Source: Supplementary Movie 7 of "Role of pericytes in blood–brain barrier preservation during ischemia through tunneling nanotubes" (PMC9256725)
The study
The authors co-culture human brain astrocytes with human brain pericytes or brain endothelial cells, film them live, and ask whether and how these cells exchange organelles, in normal conditions and after stress.

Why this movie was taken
It belongs to the basic description of astrocyte-pericyte co-cultures without ischemia or drugs. Before mixing, pericytes (the intended donors) were stained with MitoTracker Deep Red, a dye that depends on mitochondrial membrane potential (red), and washed for about 24 h to limit dye leakage. Astrocytes (the intended acceptors) were stained with CellMask Orange, a plasma membrane dye shown in blue, which cells can take up over time. The cells were seeded sparsely on glass and imaged by live widefield time-lapse fluorescence microscopy; the frames also show a grey background image of cell outlines. The text places this group of movies between 1 and 24 h after seeding; the exact time, frame interval and scale are not given. Single view, no printed clock.

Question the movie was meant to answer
Where is the red-labelled material relative to the blue-labelled cell, and does its position change over time?

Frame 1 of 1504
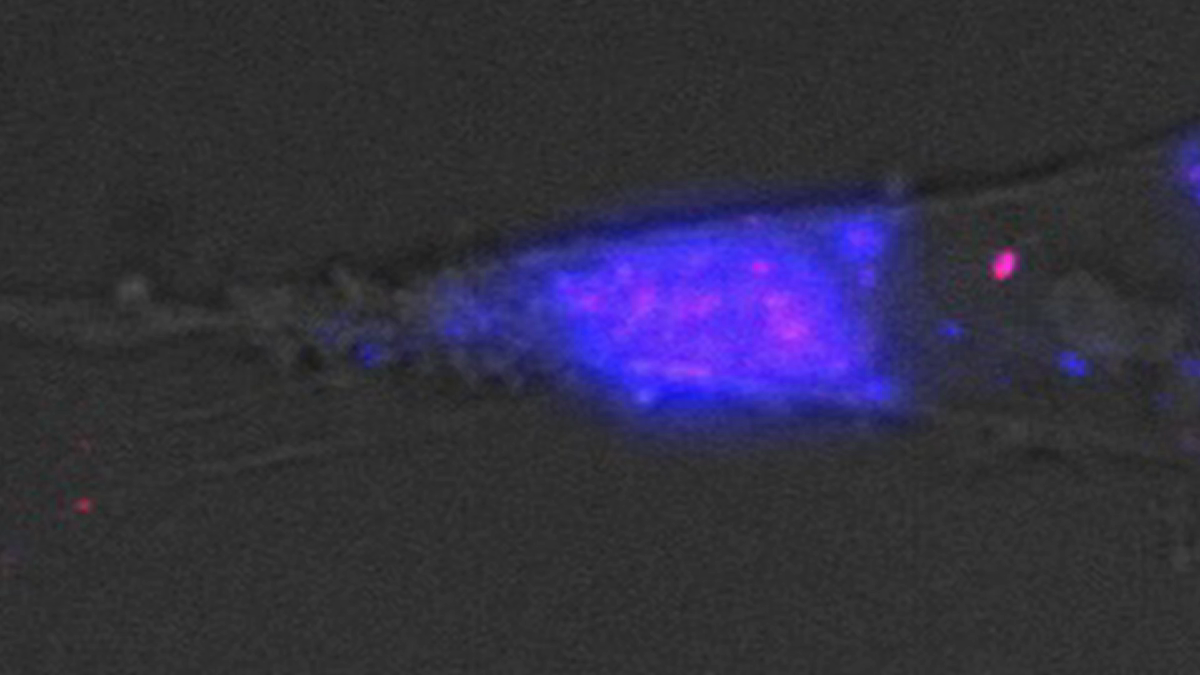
This co-culture pairs two blood-brain barrier neighbours: pericytes, which wrap capillaries, and astrocytes, whose endfeet cover them. Pericyte mitochondria were loaded with MitoTracker Deep Red, which accumulates according to membrane potential, and astrocytes with CellMask Orange, a membrane dye that endocytosis carries inward over time. In other systems, cells pass mitochondria through tunnelling nanotubes, vesicles or engulfed debris; here the question is whether pericyte-derived material is in or on the astrocyte, and whether it moves.

At the start, the field holds only the rear part of a stretched astrocyte; the paper's wider view of the same cell (Supplementary Movie 6) shows the rest. CellMask fills a wedge of rear cytoplasm that tapers into a granular tail. Ahead of it lies a CellMask-poor zone, almost certainly the nuclear region: it holds a pale, nucleolus-like body, and a second, larger CellMask-rich cytoplasm lies beyond it, outside this field. MitoTracker is already present. One bright ovoid lies over or beside the nuclear region and carries strong CellMask as well; neighbouring CellMask puncta of similar brightness show almost no MitoTracker, so CellMask bleed-through does not explain it. It could be a mitochondrion or dye-labelled debris in a vesicle. Weaker patches overlap the rear cytoplasm and could be transferred organelles, leaked dye or partial bleed-through. A few specks lie beyond the tail. Widefield imaging cannot separate inside from above or below, and one frame shows no transfer.

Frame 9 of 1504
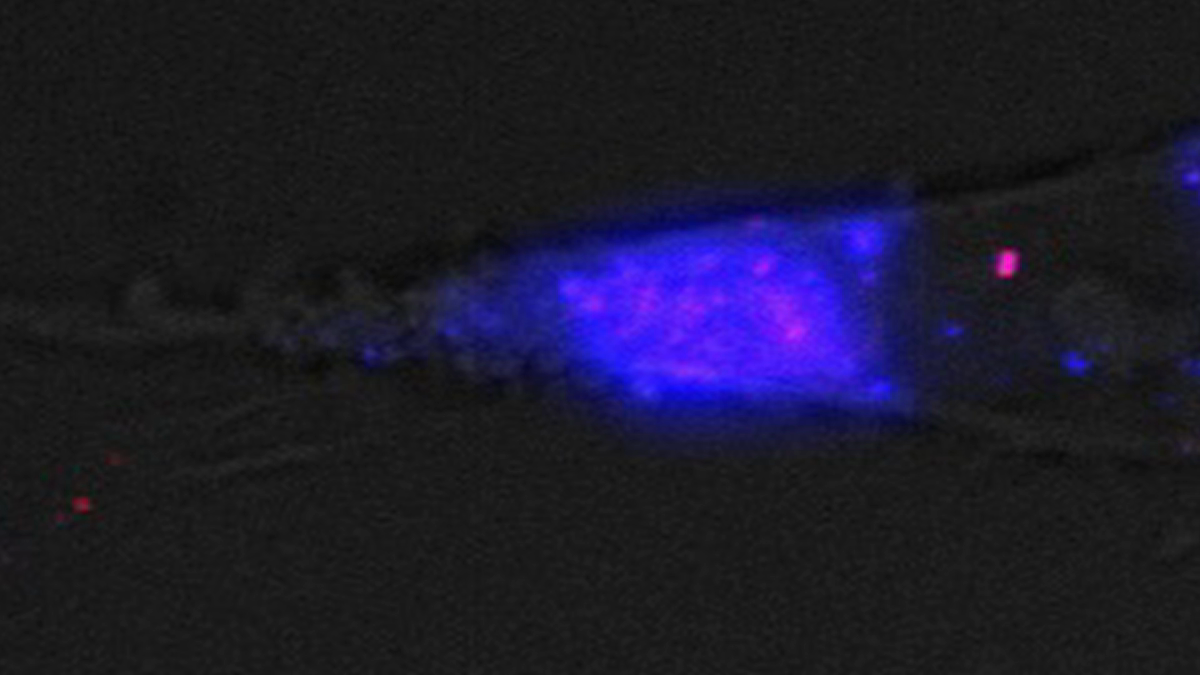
The astrocyte holds its shape and position over this interval, while its small contents shift only slightly. The picture is unchanged until a single step just before the current frame, so this is effectively one time point later, about 8 seconds by the clock of the wider view. The whole field, background included, darkens at that step, so the crisper, weaker-looking MitoTracker patches cannot be read as depolarisation or dye loss.

The double-labelled ovoid stays over or beside the nuclear region, turning or reshaping a little without approaching the rear cytoplasm. The nearby CellMask puncta also barely move, which fits cargo tethered or confined around the nucleus but equally fits material stuck to the surface. Over the rear cytoplasm, the MitoTracker patches keep nearly the same layout, with small local rearrangements. The granules of the tapering process rearrange slightly, probably through membrane or vesicle movement. Near that end, the brightest faint speck stays put while the weaker ones around it appear at different positions; one step cannot tell drift from transport. No transfer is visible.

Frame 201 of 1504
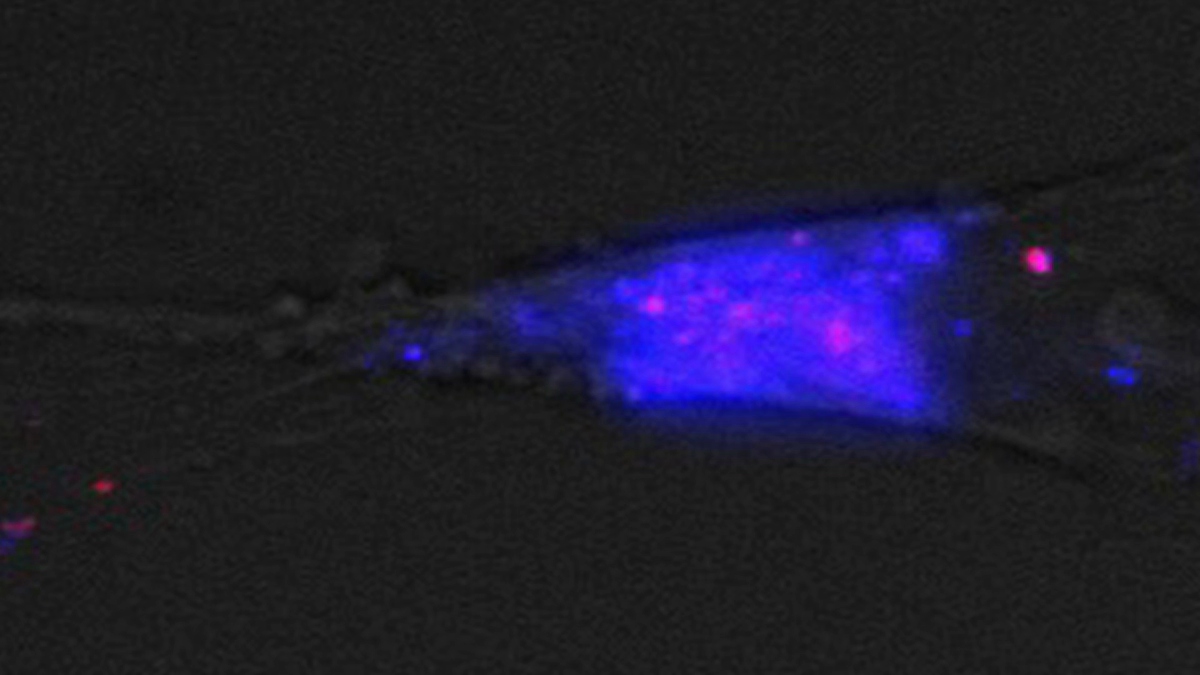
The astrocyte's rear cytoplasm and nuclear region move forward together while the tapering end retracts. The front of the rear cytoplasm advances about 2 µm in roughly 3 minutes, and a bleb-like swelling on the tail slides steadily toward it, covering several times that distance. Actomyosin contraction at the rear probably drives this. In the wider view the cell's distant front edge stays where it was, so stage drift does not explain the movement, and the rear is being drawn toward a front that holds. The free specks beyond the tail shift less and irregularly.

The double-labelled ovoid advances too, turning as it goes, with a pause and slight back-step before it resumes; it lags a little, so the gap to the rear cytoplasm narrows slightly. One CellMask punctum over the nuclear region keeps similar pace while another, nearer the rear cytoplasm, lags, suggesting different attachments. The persistent MitoTracker patch and the upper-edge spot travel with the rear cytoplasm, while smaller patches rearrange. Shared movement supports physical association, inside or on the surface, but does not exclude bleed-through over the dense cytoplasm. Beyond the tail, a separate particle near the field edge now carries both labels, so double labelling alone does not prove uptake.

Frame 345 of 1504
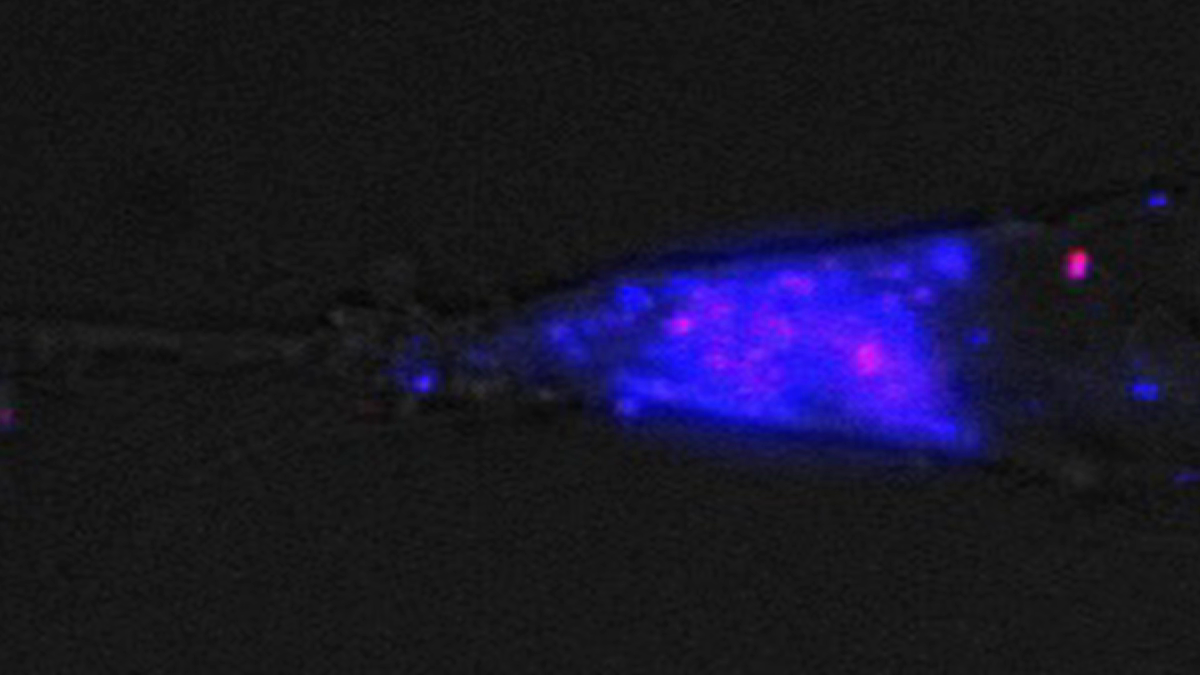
A weakly MitoTracker-positive particle, probably the brightest of the specks beyond the tail, now approaches the astrocyte. It lingers at first, then covers about 7 µm in some 20 seconds along the path of a faint thin fibre to the blebbing tail, fading as it goes. Retraction or recoil of that fibre could drag it in; surface transport or sliding along a nanotube is also possible. Its net approach shows movement toward the cell, not uptake, and the fading could be defocus or dye loss. The double-labelled particle slips back to the edge of view.

The rear cytoplasm's advance continues. The two strongest MitoTracker patches over it keep their spacing as they travel with it, while the upper-edge spot dims. The ovoid keeps turning and now moves forward farther than the rear cytoplasm and slightly farther than the nuclear contents beside it, so the gap widens: there is no sign of delivery into the dense rear cytoplasm. Meanwhile a CellMask punctum enters along the upper margin of the nuclear region and moves rearward, opposite to the ovoid, suggesting retrograde membrane or vesicle traffic.

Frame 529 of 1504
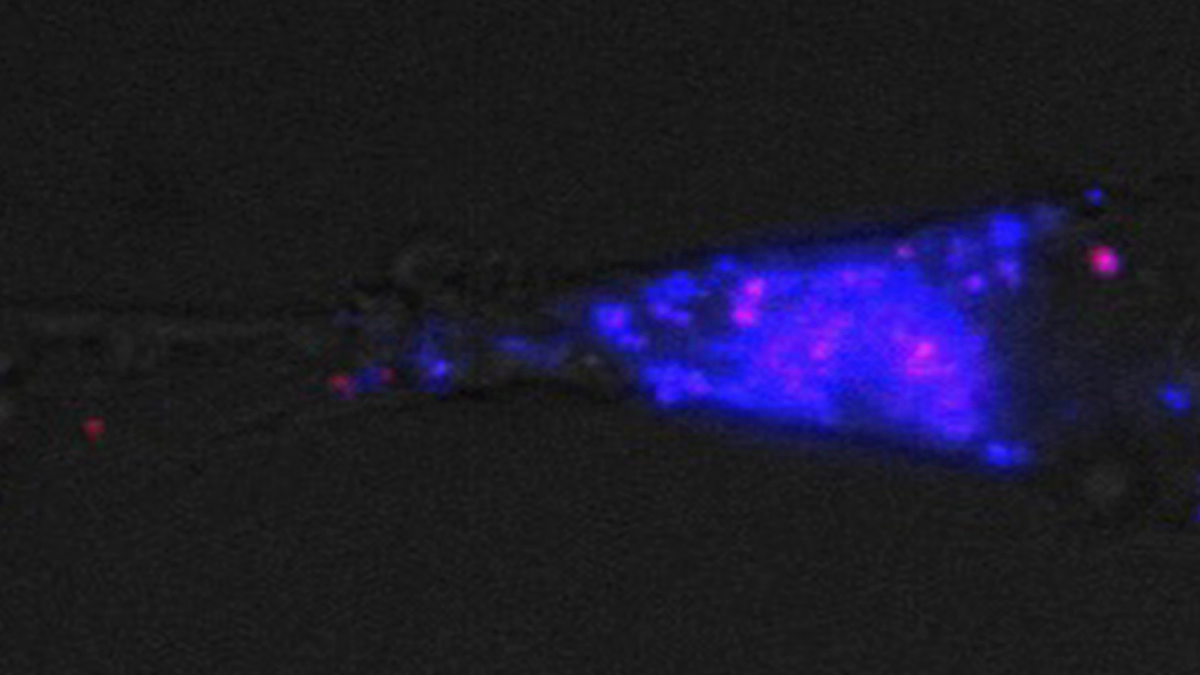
The astrocyte keeps drawing its rear forward at a steady pace while its tail lags, as if the rear adhesions resist. The corners of the rear cytoplasm draw out along the flanks of the nuclear region, and CellMask puncta become more distinct at its narrowing rear, probably vesicles exposed as cytoplasm moves forward.

The double-labelled ovoid moves only about half as far as the rear cytoplasm and stalls late on, so the gap narrows again. CellMask puncta over the nuclear region move about as far as the ovoid, so it mostly rides with that region and the cytoplasm catches up; this is not directed delivery. Over the rear cytoplasm, the rear MitoTracker patch resolves into two spots that turn about each other while moving forward, and a small upper-edge spot outpaces its surroundings. Such independent motion favours discrete, mobile organelles or vesicles over uniform bleed-through, though not necessarily inside.

At the tail, MitoTracker signal reappears and is soon joined by CellMask-positive material, forming a double-labelled cluster that jostles without net progress and ends as two spots flanking a CellMask punctum. If this is the earlier particle, its fading was probably defocus. MitoTracker specks beyond it come and go: one wanders near the field edge, and late on one separates from the cluster and heads away from the cell. Material is therefore lost from the tail as well as gathered, and none visibly moves inward.

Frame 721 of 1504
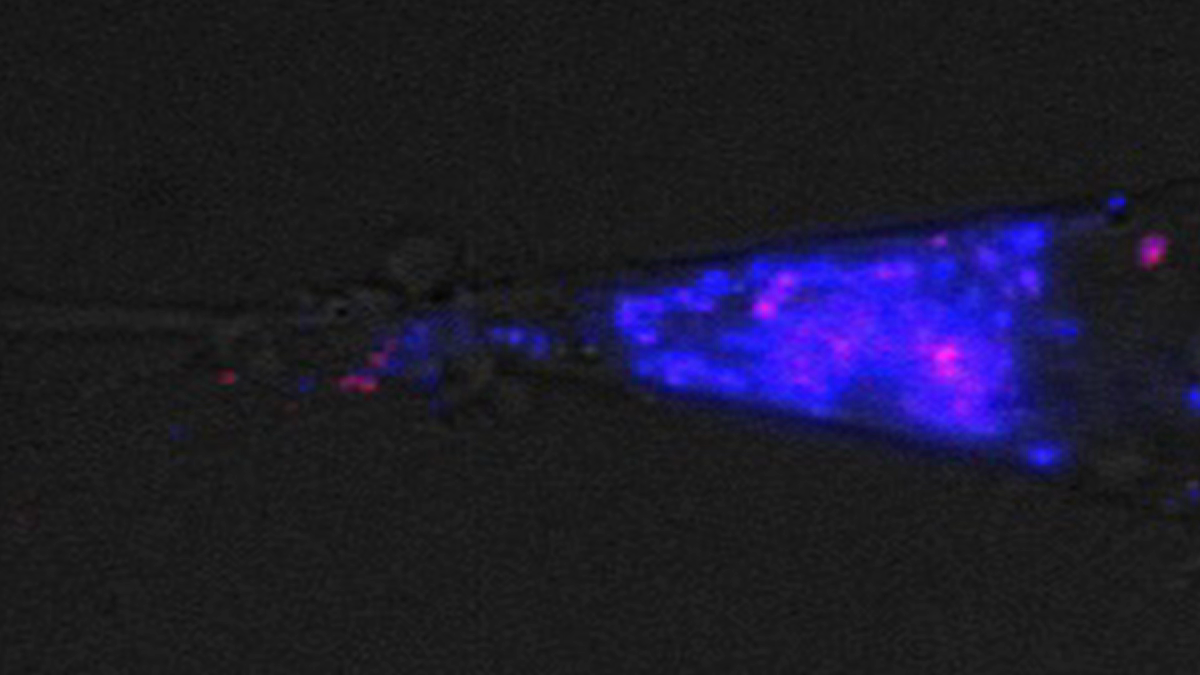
The astrocyte's rear cytoplasm keeps advancing slowly over a nearly stationary tail, so the rear stretches further. A short CellMask-positive projection appears at its front mid-interval and persists, perhaps a membrane ruffle or vesicle reaching over the nuclear region. The double-labelled ovoid first slips back slightly, then moves forward for a minute or so, fastest mid-interval, steps back about half a micrometre and settles after one more step, ending about twice as far along as the rear cytoplasm and the nuclear contents. The gap widens again, which argues against steady delivery and suggests brief transport or changing attachment superimposed on movement with the nuclear region. The MitoTracker patches over the rear cytoplasm travel with it, the rear pair still tilting slightly.

More MitoTracker-positive specks gather at the tail around the double-labelled cluster. One runs quickly toward it early on; others follow with pauses and back-steps, trailed by a CellMask-positive speck. Individual identities are uncertain, but repeated approach is not what freely drifting debris would do. With the tail stationary, sliding along, or recoil of, thin trailing fibres is likelier than dragging by the tail itself. None visibly moves on into the dense rear cytoplasm.

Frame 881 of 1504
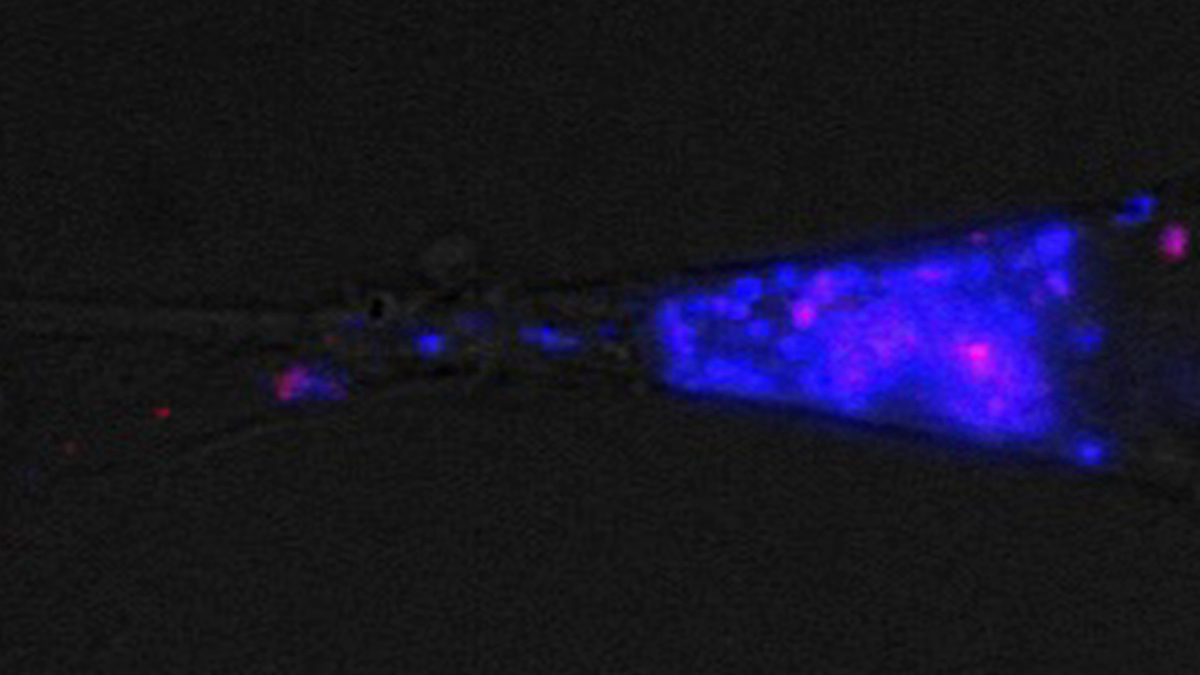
The astrocyte's trailing tail now advances with the rear cytoplasm, instead of staying nearly stationary, probably because its rear adhesions are releasing. The rear edge of the dense cytoplasm gains most in the second half of the interval, and the blebbed tail covers a similar distance.

The exchange-like activity at the tail reverses. The MitoTracker specks first move in among the tail's CellMask puncta, linger there, then back out as a compact clump carrying both labels, fastest toward the end. Because the clump moves opposite to the tail, it is not simply left behind. A lone MitoTracker speck retreats more steadily, both near a faint thin fibre. Bidirectional traffic along such a fibre, elastic recoil or drift could explain this. The gathering I described earlier was therefore reversible, not stable capture; whether the clump's CellMask came from this astrocyte is unclear.

Over the rear cytoplasm, the MitoTracker patches still travel with it. The double-labelled ovoid moves forward about as far as the nuclear contents and lags the rear cytoplasm, slightly narrowing its gap without reaching it.

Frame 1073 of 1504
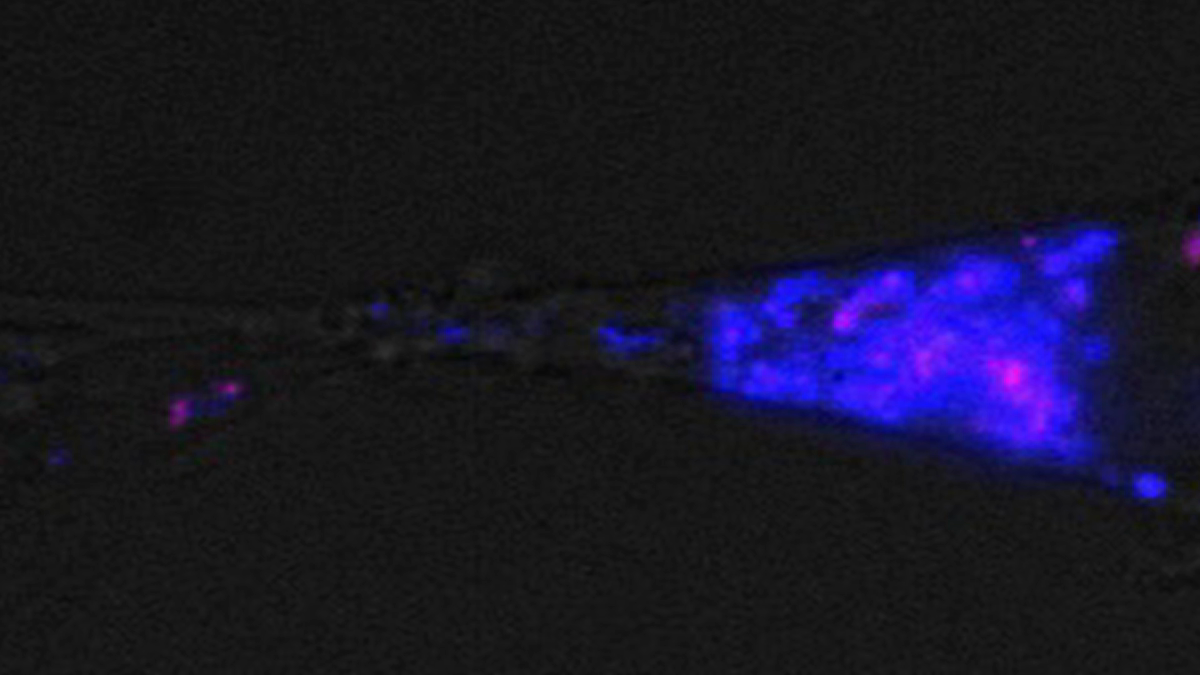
The astrocyte keeps drawing its rear cytoplasm forward, the rear edge gaining slightly on much of the front, so this cytoplasm compacts against the nuclear region as it travels. The tail follows more slowly, which still suggests uneven release of rear adhesions. A CellMask punctum at one leading corner pulls ahead on a narrow strand along the flank of the nuclear region, while another just in front of the rear cytoplasm lags and is almost overtaken.

Over the rear cytoplasm, the rear MitoTracker pair becomes a more elongated streak beside a CellMask-poor pocket, and the main patch extends toward the leading corner, both moving with their surroundings. This supports deformable, associated structures, but not specifically transferred mitochondria. The double-labelled ovoid advances with the nuclear contents and less than the rear cytoplasm; it is still outside that cytoplasm as it reaches the edge of this field.

Beyond the tail, the double-labelled clump first hesitates and turns, then retreats in uneven steps, ending as two MitoTracker spots flanking CellMask material. Its sustained retreat further weakens any case for stable capture. A loose aggregate on a fibre, or drifting beside it, seems likelier than delivered cargo.

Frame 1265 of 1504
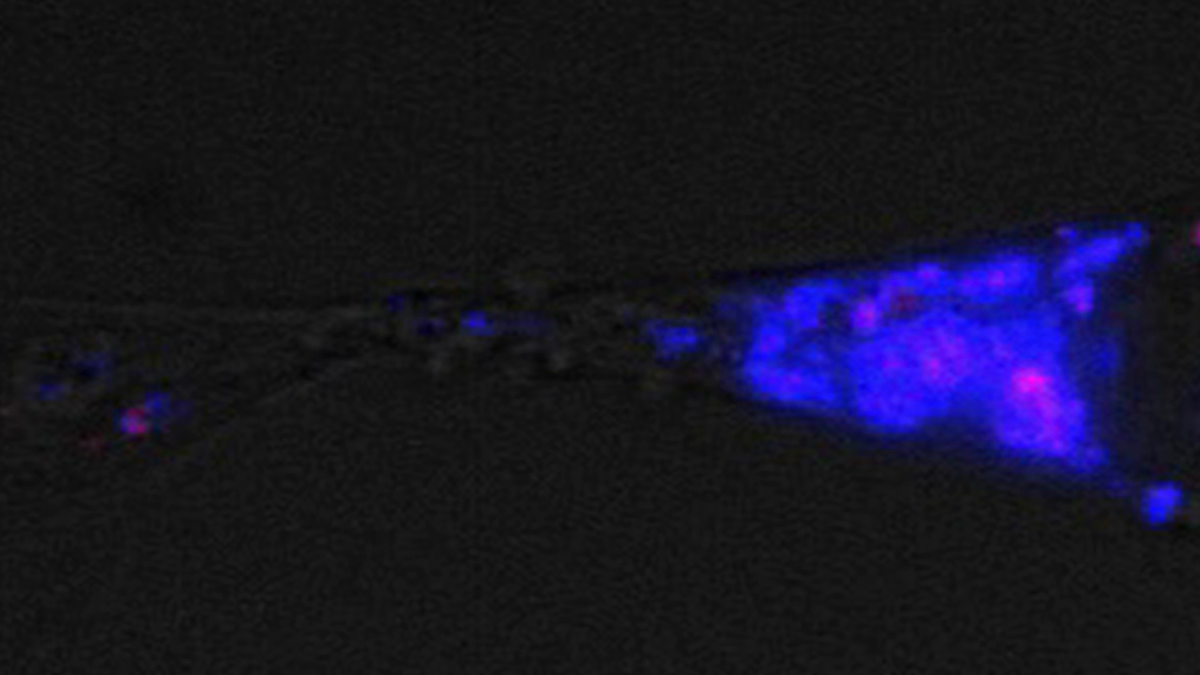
The astrocyte's rear creeps forward and its tail now keeps pace, so rear release roughly matches advance. The rear edge still gains slightly on the leading interior. CellMask-rich material separates into clearer lobes, with a rounded mass behind the front one, probably vesicle-rich cytoplasm packing around organelles excluded from endocytic traffic.

Over the rear cytoplasm, the rear MitoTracker streak resolves into a rounded spot and a second signal ahead, both travelling with the cell. A faint MitoTracker patch persists beside them in a CellMask-poor pocket. Bleed-through explains that patch poorly, though widefield imaging still cannot tell inside from above or below, or mitochondrion from leaked dye.

Beyond the tail, the double-labelled clump contracts, elongates and loosens. A MitoTracker speck leaves its cell-facing end and moves several micrometres toward the tail along the trailing fibre, while the remaining clump shifts away from the cell: material from one cluster goes both ways. CellMask puncta enter from the field edge and move toward the cell, and late MitoTracker specks appear there too, so the final double-labelled clump may include newcomers. The ovoid has almost left this field, but the wider view shows it still at the margin of the nuclear region, outside the dense rear cytoplasm.

